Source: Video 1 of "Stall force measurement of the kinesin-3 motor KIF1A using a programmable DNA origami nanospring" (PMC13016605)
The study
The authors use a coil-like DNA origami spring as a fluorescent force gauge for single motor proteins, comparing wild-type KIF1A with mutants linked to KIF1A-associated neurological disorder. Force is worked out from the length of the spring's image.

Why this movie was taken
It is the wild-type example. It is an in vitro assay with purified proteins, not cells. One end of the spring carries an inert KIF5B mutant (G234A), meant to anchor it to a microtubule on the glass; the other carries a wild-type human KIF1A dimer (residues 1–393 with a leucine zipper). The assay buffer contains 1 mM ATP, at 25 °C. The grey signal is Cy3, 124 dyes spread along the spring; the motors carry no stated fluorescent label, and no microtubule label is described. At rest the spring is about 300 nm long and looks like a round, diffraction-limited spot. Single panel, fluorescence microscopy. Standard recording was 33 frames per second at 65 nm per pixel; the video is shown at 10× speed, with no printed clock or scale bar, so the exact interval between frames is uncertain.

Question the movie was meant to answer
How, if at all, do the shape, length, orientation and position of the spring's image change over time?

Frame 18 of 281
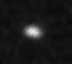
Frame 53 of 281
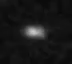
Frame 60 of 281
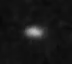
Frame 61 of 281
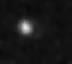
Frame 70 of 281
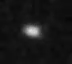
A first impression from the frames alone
KIF1A keeps the spring stretched for tens of frames without recoil. Seen: the oval persists for about 43 and about 34 frames. If each video frame is one raw exposure at 33 per second, that is about 1 s or longer, though the interval is uncertain. Established: one trap study reported no KIF1A plateaus longer than 0.2 s (PMC9926277), while a tether assay pulling along the microtubule found stalls of about two seconds (PMC13384492). Inference: KIF1A may hold load far longer when the pull lies along the track than when a bead adds an upward component. Faster slips and re-grips could also be hidden within each exposure.

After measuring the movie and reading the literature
KIF1A motor holds a stretched spring for seconds
One KIF1A-driven spring stayed stretched for about 14 and 11.5 seconds, ten times longer than first guessed, but the paper already plots these same holds and offers the same explanation; the cause is untested here.

What could not be tested comes first. No head-to-head between this spring and a bead trap exists in the material, and nothing faster than 100 frames per second, so the cause of the long holds stays inferred. The count is one wild-type spring.

What is seen is clear. At rest the spring is a round spot with no preferred axis. When the motor grips, the spot moves about 9 pixels, lengthens and points one way. It did so in six runs, two of them longer than 10 s; a seventh contact was too brief to qualify. All 43 frames of the first hold and 34 of 35 in the third are both displaced and elongated, against none of 125 rest frames. Both end in a one-frame recoil. The first hold is flat; the third creeps early and then levels. Repeated frames, saturation and bleaching do not explain it. Mixing rest images into hold frames shows that a slip filling half an exposure would have been caught in every trial; at 30% the test is complete for the first hold but weaker for the whole third (29 of 40), and at 10% it fails.

The reader's duration is wrong. All seven detachments match Figure 3a at 0.3295±0.0008 s per frame, so the holds last about 14 and 11.5 s, not about 1 s.

That match also settles novelty. Figure 3a and its Gaussian-width supplement plot this very recording. The authors report stalls of tens of seconds, contrast them with brief trap stalls, and credit load along the microtubule. They pool 86 events and fit two rates.

The P305L movie, one spring, holds steady but with little stretch; no control without motor or ATP is offered.

On cause, a parallel DNA tether gives KIF1A stalls of 1.9 s, which agrees in direction. But the three-bead trap also pulls parallel, and its paper reports no plateaus beyond 0.2 s, so geometry alone does not suffice; I put it at about even odds. Buffer, including 10% glycerol added by correction, and motor species differ. Slips below 10 ms remain possible, since KIF1A re-engages largely within 2 ms in that trap, though the tether paper argues against them for its own data.

Conclusion: real, clear, and already plotted, quantified and interpreted in the source paper. The open disagreement between tethers and three-bead traps is already discussed in print and cannot be settled from this movie.

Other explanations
1. Many short slips and re-grips inside each exposure, about 25% as a contributor. For: three-bead re-engagement largely within 2 ms. Against: full-recoil slips filling half or more of a shown exposure are excluded in holds 1-3, and 30% in hold 1; the movie appears to show one raw frame in ten, and Fig. 3a fills the gaps without full recoil; the 100-fps trace (two holds) shows none; PMC13384492 argues against it for its own tether. Partial step-backs do occur in the paper's traces. Slips under about 10 ms are untested. 
2. Buffer or construct, about 25% as a contributor, untested. This assay: SRP90, corrected to contain 10% glycerol, human KIF1A. Three-bead trap: BRB80, rat KIF1A. 
3. Motor stuck, not cycling, under 5%: six runs re-extend from rest to a similar place, though the two long holds themselves could be arrested states. 
4. More than one KIF1A on the spring, about 5%: one handle per end by design; motors are unlabelled, so not excluded. 
5. Repeated-frame, saturation, bleaching or fitting artefact, under 2%.

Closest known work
PMC13016605 (opened, source): same recording, observation and explanation; nothing is left as new except the movie-to-figure frame timing. PMC13384492 (opened at passages), nearest outside paper: KIF1A on a parallel DNA tether, stall duration 1.90 s; same kind of hold, shorter; rat motor head, kinesin-1 neck coil, dsDNA tether; discusses geometry and hidden slips, and cites the source preprint. PMC9926277 (opened at passages): single- and three-bead traps, no long-lived (>0.2 s) KIF1A plateaus, re-engagement largely within 2 ms. PMC7844421 (opened at passages): optical tweezers, KIF1A usually detaches before a plateau. PMC13686615 (opened): correction adding 10% glycerol. Titles and abstracts only: PMC13384491 (kinesin-1 at low vertical force), PMC5159853 (nanospring with myosin VI).

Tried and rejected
Movie frames as raw 33-per-second exposures: rejected (0.3295 s/frame). Repeated frames, saturation and bleaching steps: rejected. Slips visible in holds 1-3: none, with a positive control that works at 50% everywhere but finds only 29/40 at 30% in hold 3 as a whole, and fails at 10%. Hold 3 as a flat plateau throughout: rejected, it creeps early. 'Parallel load alone explains it': weakened by the three-bead result. Unresolved: ten frames at exactly 33 per second would be 0.303 s, about 9% below the 0.3295 s fitted; ten 33-ms frames would fit.

